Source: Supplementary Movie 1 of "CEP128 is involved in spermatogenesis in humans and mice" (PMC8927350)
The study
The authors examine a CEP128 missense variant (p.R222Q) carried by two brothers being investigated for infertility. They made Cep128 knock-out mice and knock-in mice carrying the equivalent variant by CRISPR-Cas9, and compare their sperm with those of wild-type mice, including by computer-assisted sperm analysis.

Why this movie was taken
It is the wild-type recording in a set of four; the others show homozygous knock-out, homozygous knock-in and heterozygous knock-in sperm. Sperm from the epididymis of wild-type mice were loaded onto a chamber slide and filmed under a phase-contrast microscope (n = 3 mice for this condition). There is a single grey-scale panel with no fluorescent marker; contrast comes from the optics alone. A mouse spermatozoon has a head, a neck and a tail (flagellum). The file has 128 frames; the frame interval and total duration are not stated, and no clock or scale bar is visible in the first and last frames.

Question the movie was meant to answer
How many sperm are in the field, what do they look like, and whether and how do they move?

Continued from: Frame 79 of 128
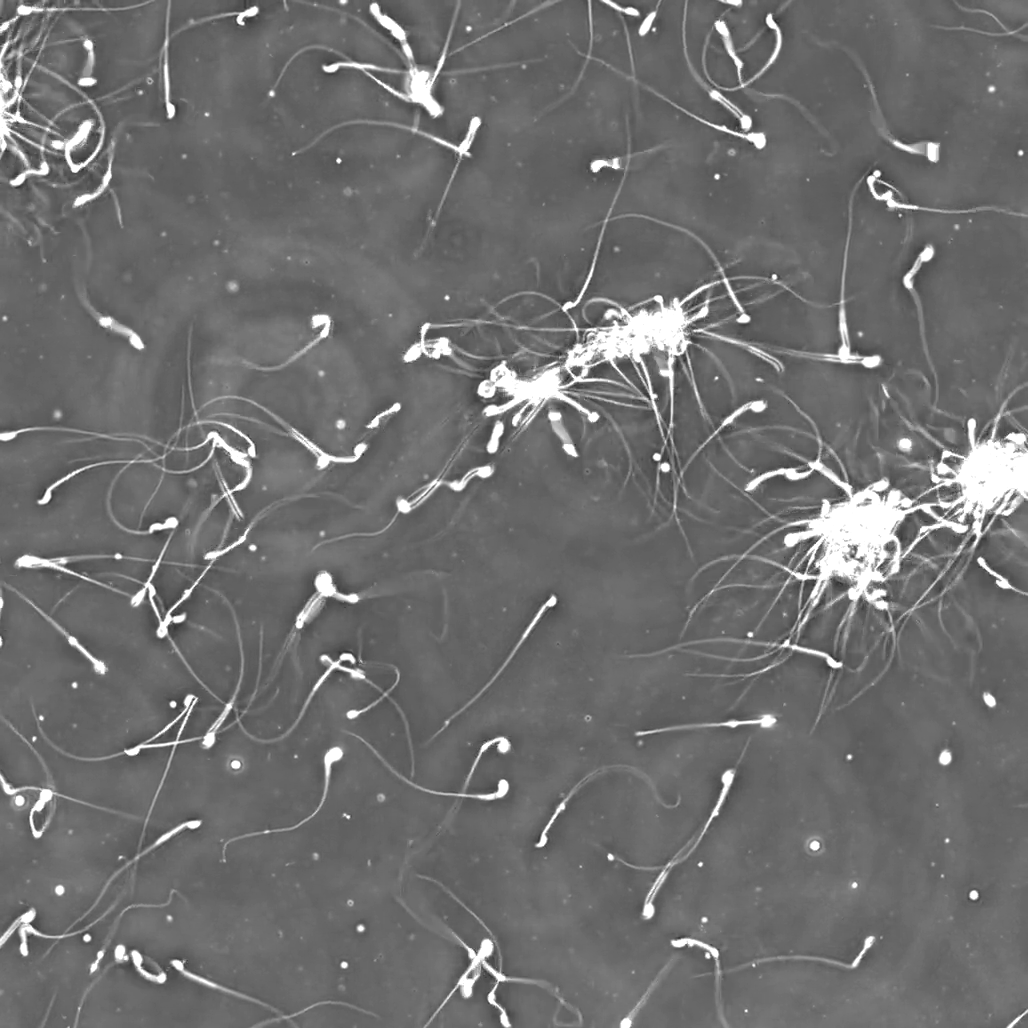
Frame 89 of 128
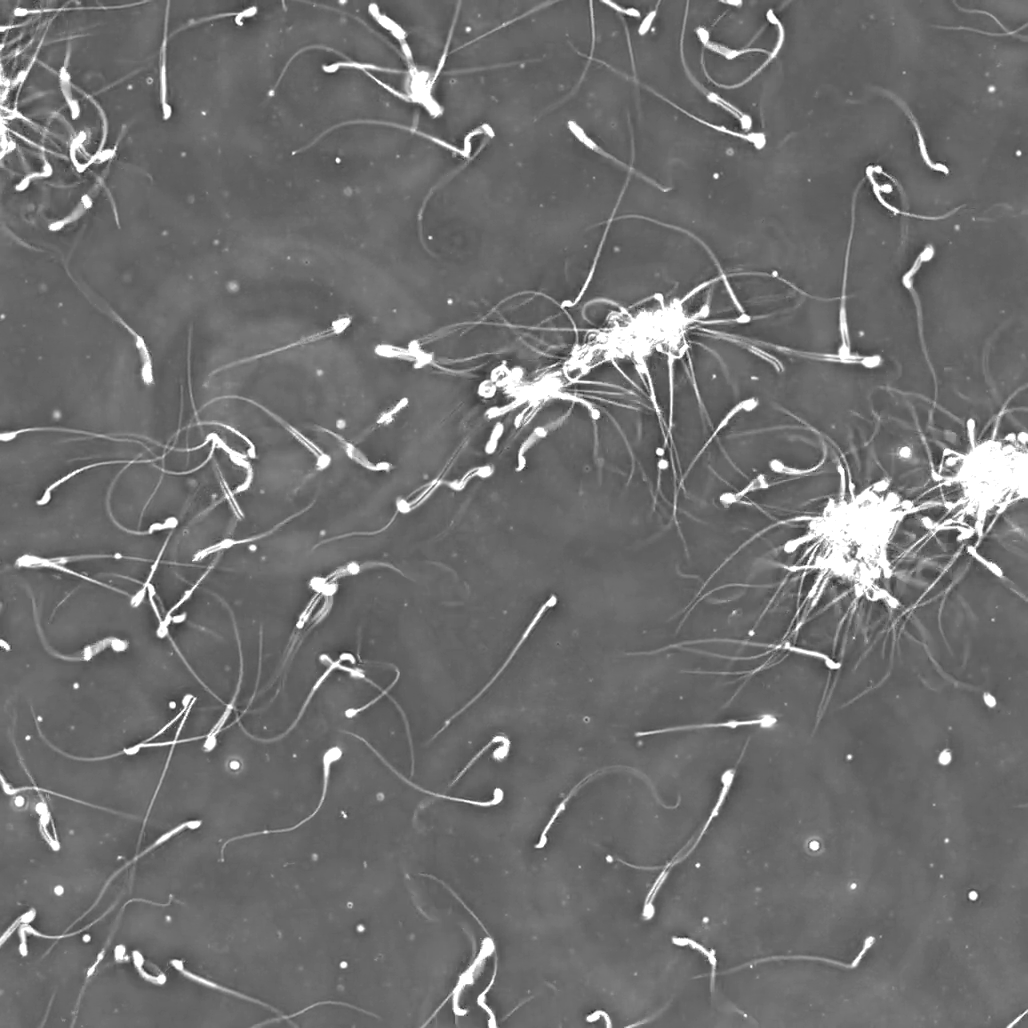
The motile wild-type sperm progress steadily. The one above the central cluster advances head-first again, by between one and two head lengths, while its tail passes through an S-shaped bend, straightens, bends and straightens once more, which is about one beat. The sperm beyond the upper-left cluster swings its head and ends about two head lengths farther out. Because its midpiece and tail move along too, a slack attachment does not explain the gain. The sperm near the left edge turns its head and curves its tail while it moves on, so its straight posture was a phase of swimming.

Left of the central cluster, a sperm that had curled as it passed a stationary head extends and moves past it. At the edge of the upper-left cluster, another head and midpiece begin to emerge. In the gap before the right-hand clusters, a second sperm suddenly curls its head beside its neighbour's, a fast stroke after slower bending. The central and right-hand clusters and several isolated straight cells stay put.

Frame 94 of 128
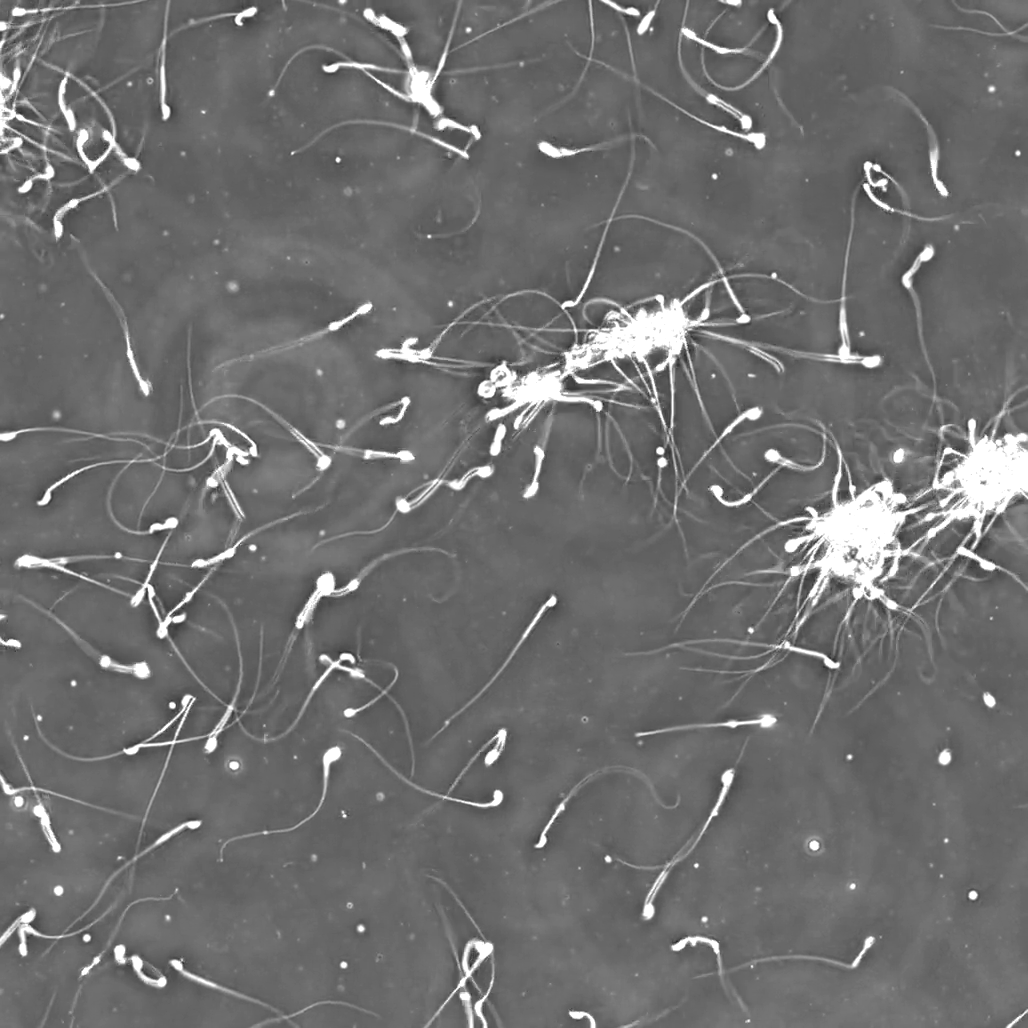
The motile sperm are caught within about half a beat, so swinging and travel mix. The one above the central cluster swings its head round and gains one to two head lengths, its tail changing from straight to arched. Its head briefly smears into a broad shape; this could be a quick sideways sweep within the exposure or the flat head rolling. Mouse sperm elsewhere often roll in step with the beat (PMC4354980), but one broad frame does not show that here.

Near the left edge, the swimming sperm hooks, then straightens nearly two head lengths farther on, the same head-first progress it was already making. The sperm outside the upper-left cluster advances only about half a head length while it bends, as expected in a part of the beat that produces little thrust.

In the gap before the right-hand clusters, the sperm that had curled extends toward its neighbour and then curls the other way, consistent with dynein switching sides. The central and right-hand clusters and many isolated straight cells stay fixed.

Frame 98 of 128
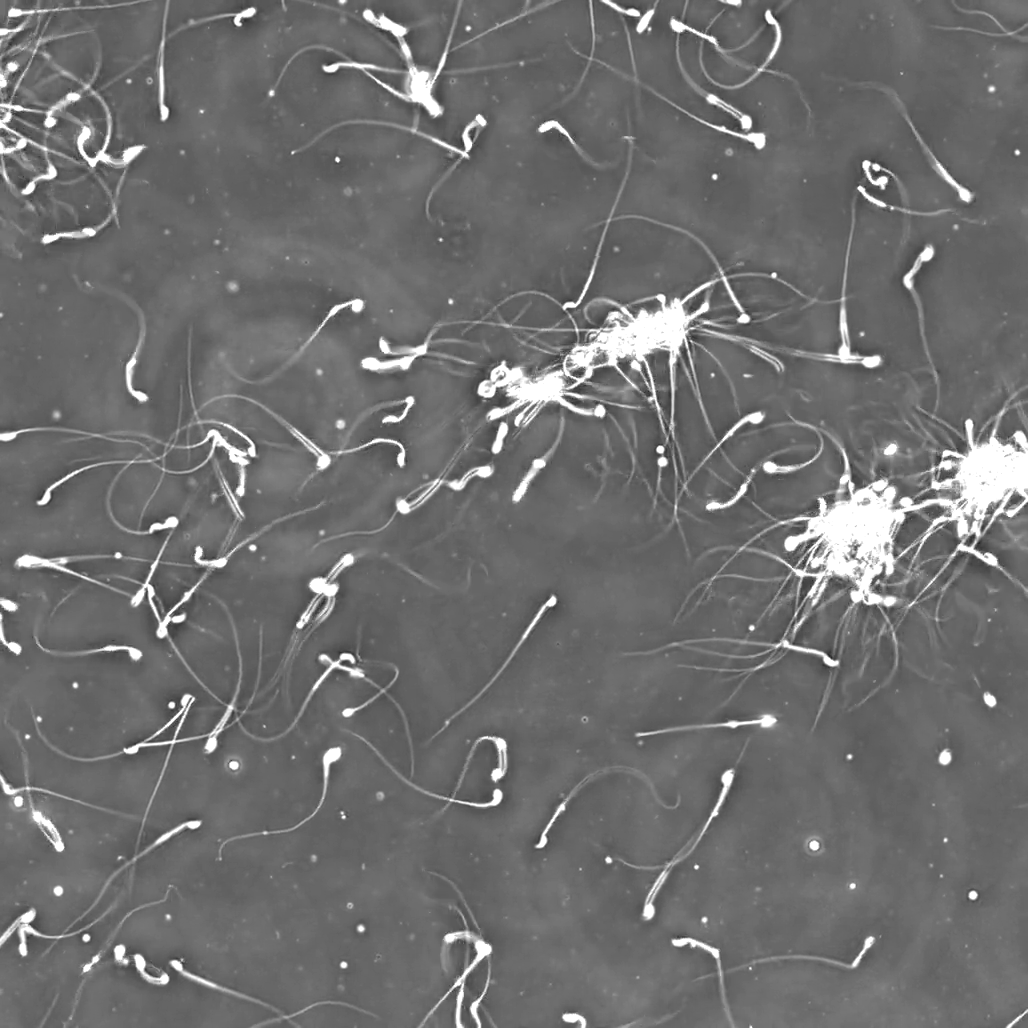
The motile sperm reverse their bends over only a few frames, and forward progress within each beat is uneven. The cell above the central cluster first steps back by about one head length as its head tips the other way and its tail changes from an arch to an S, so it ends with little gain. Mouse sperm studied elsewhere swim in the same way, each biased half of the path having a non-progressive and then a progressive part (PMC4354980). This looks like recoil within the beat, not a stall or pivoting about a held tail, because the visible tail shifts along with the cell.

Heads widen briefly in this cell and in others beside the upper-left and central clusters. Rolling of the flat head or motion blur could each do that. A sperm beyond the upper-left cluster bends into an S. Near the left edge, another flips its curve to the opposite side, as expected when dynein sliding switches sides. The upper-right cell straightens and reaches outward, still gaining ground. The clusters in the centre and at the right, and many straight cells, remain fixed.

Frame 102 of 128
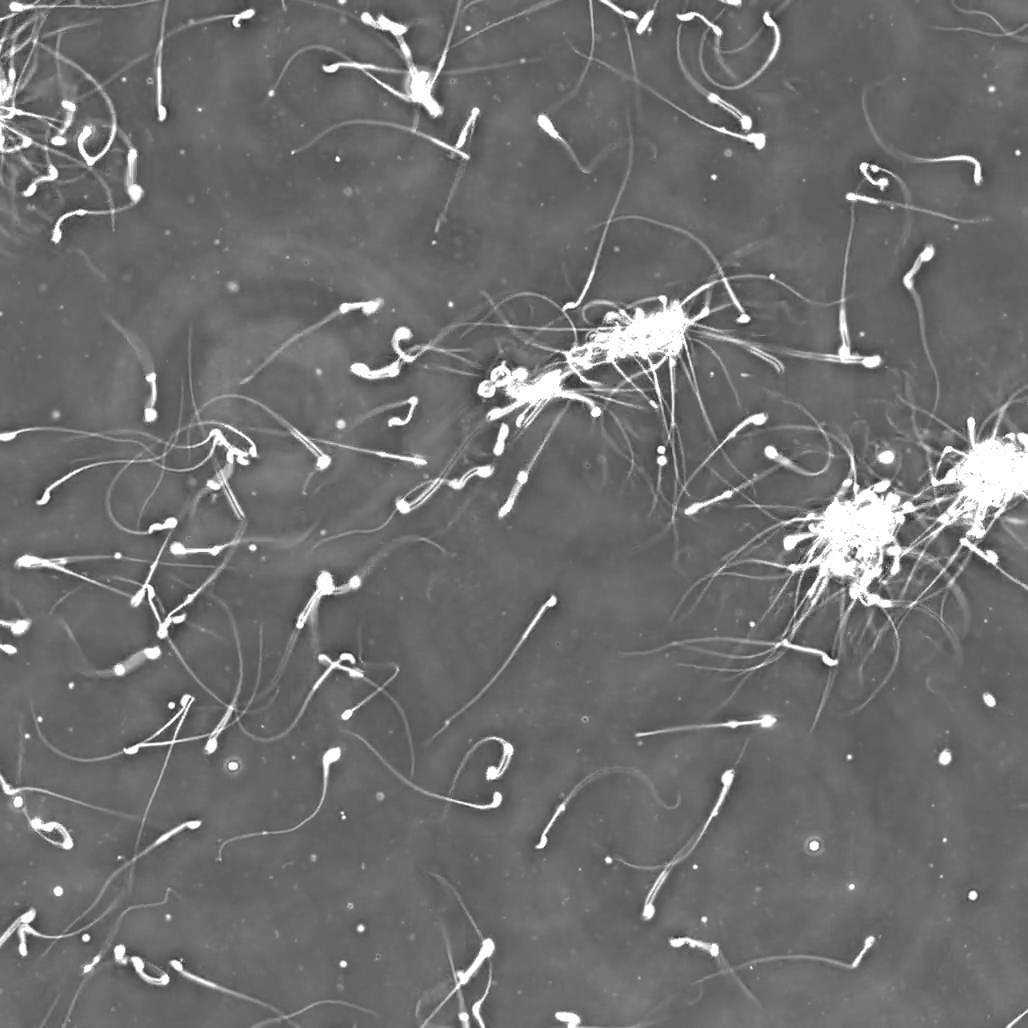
Motile sperm are again caught in part of a beat, so head swings exceed net travel. The cell above the central cluster swings its head outward and back and gains at most about half a head length. Beyond the upper-left cluster, a sperm newly out of the cluster sweeps its head from sideways to pointing down. The upper-right sperm hooks from nearly straight within a frame or two, then holds that bend. Left of the central cluster, a hooked sperm straightens and stays straight. Just beyond the central cluster, sperm whose heads had been travelling side by side now spread apart, so that association loosens. These fast strokes and brief holds fit dynein activity switching between sides of the axoneme at different times in each cell.

Several midpieces and heads smear into fan or bar shapes mid-stroke. Such broadening is explained by a rapid sideways sweep within one exposure, so it is not evidence of rolling. The central and right-hand clusters stay anchored, and several isolated straight cells in the lower half remain still.

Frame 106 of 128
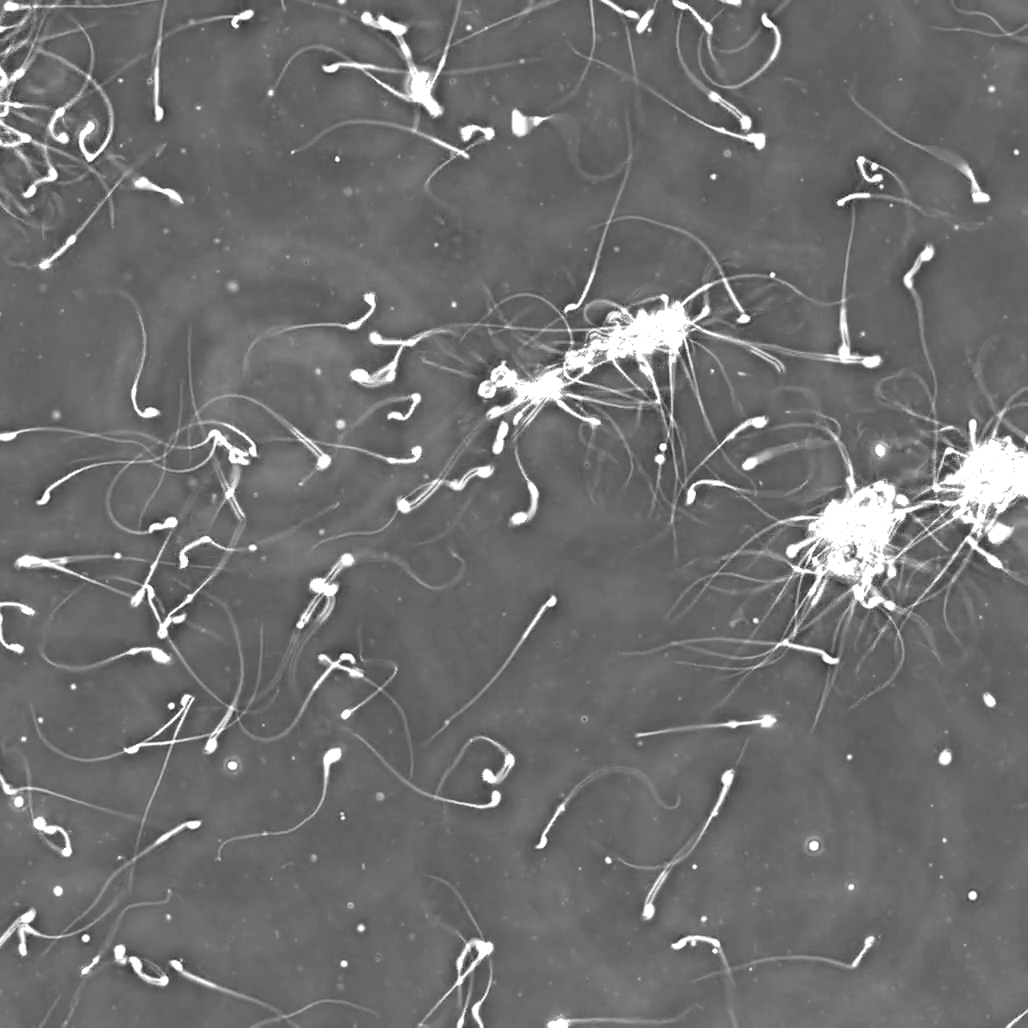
The sperm above the central cluster makes the propulsive part of its beat, and its axonemal wave is traceable. Its head moves outward by about one and a half head lengths, while the tail bend shifts the other way, from near the midpiece toward the tail tip. A bend passing backward as the cell goes forward is what propulsion predicts, and the tail is drawn along. Beyond the upper-left cluster, two sperm straighten and move outward, one by about two and a half head lengths and the other by nearly two, their midpieces advancing too. One of these is leaving the cluster; the other has swum past its edge.

Other sperm spend this phase on bending. Below the central cluster, one that has left the cluster bows gradually from straight to curved, its head staying close to its starting place. To the right, another sweeps within about one frame, then holds a hook, while the upper-right cell opens out. Fast and slow bends side by side suggest that cells are at different phases, or that dynein activity or load differs. Several isolated sperm stay fixed.

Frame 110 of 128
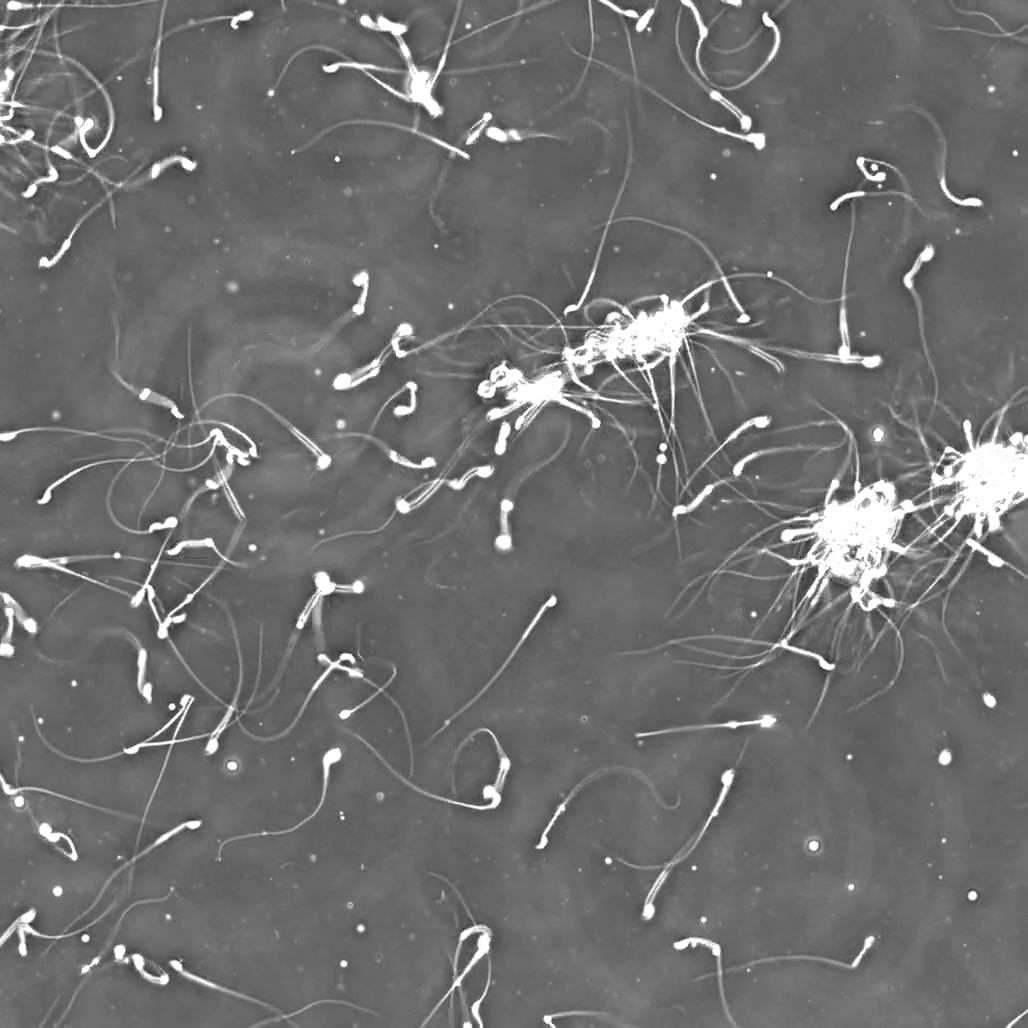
Many motile sperm are now in the reverse half of the beat, and several gain one to two head lengths. Left of the central cluster, one advances as its head tips from side to side. The sharp bend at the end of its midpiece passes into the tail, a second example of the backward-moving wave that axonemal propulsion predicts. The sperm that had bowed below the cluster unbends and moves outward by about two head lengths while its tail swings to the other side, so the bow was the slow phase of a propulsive beat.

The sperm above the cluster gains about one and a half head lengths and nearly reaches a folded neighbour. Beside the upper-left cluster, one throws its head from down to up, then recurves, and two on the left flip through smeared mid-strokes; over so few frames these swings hide their slower travel. The upper-right cell forms an S with little head travel. The central and right-hand clusters and several straight cells in the lower half remain fixed.

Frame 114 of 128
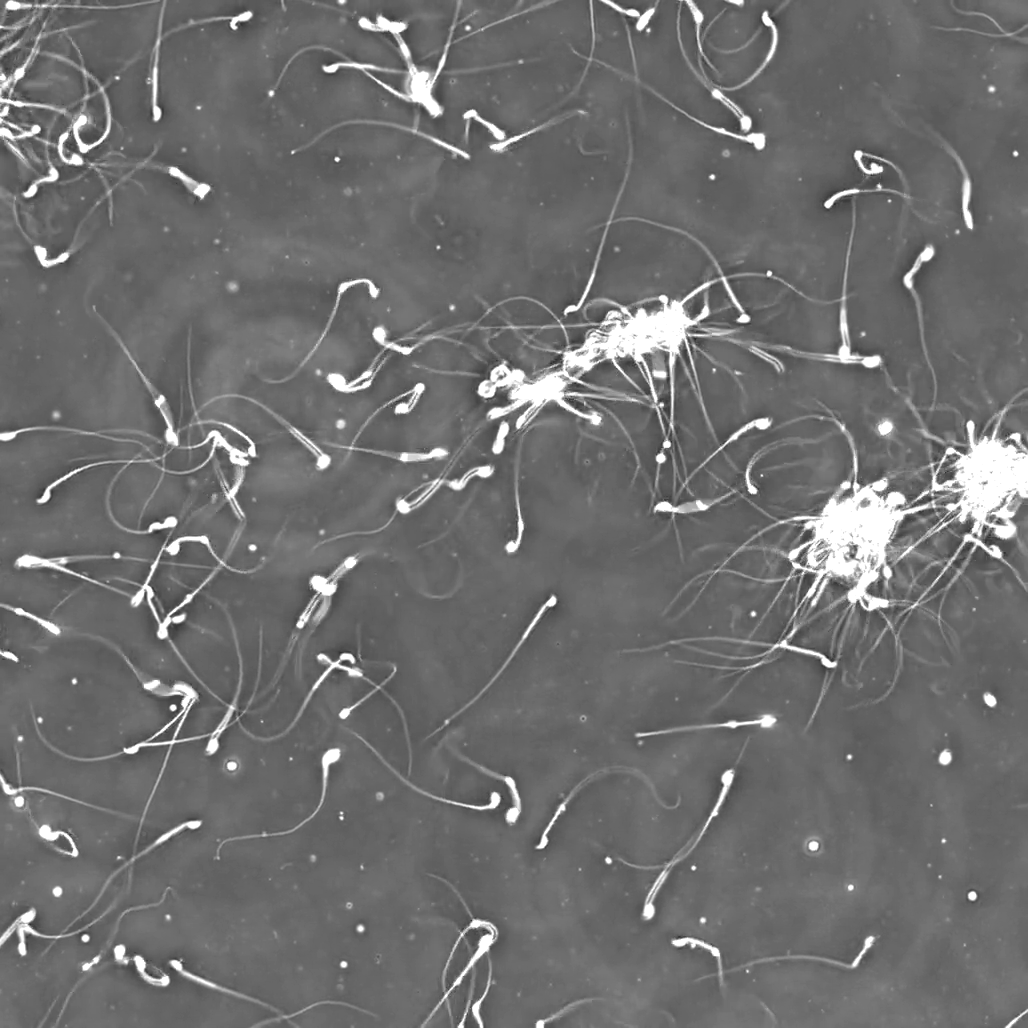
Bends keep reversing, and the swimmers keep travelling with their whole cell bodies. At the left, one advances between two and three head lengths until its head reaches a stationary folded cell; its midpiece base moves along too and its tail passes through an S-shape, as axonemal thrust should produce.

Nearby, another sperm hooks gradually and then straightens, while one left of the central cluster straightens and recurves to the opposite side, consistent with dynein switching sides. Below the centre, a looped sperm completes its turn: its head slips about two head lengths past its stationary neighbour's head while its tail sweeps across behind it. This cell had curled back on its own path, so its bending was probably strongly biased to one side. In other work, mouse sperm that fail to roll swim in circles for that reason (PMC4354980).

The upper-right cell swings its head down through a smeared stroke. The sperm above the central cluster comes up against its folded neighbour and swings its tail there without clear gain. The central and right-hand clusters and several straight cells stay fixed.

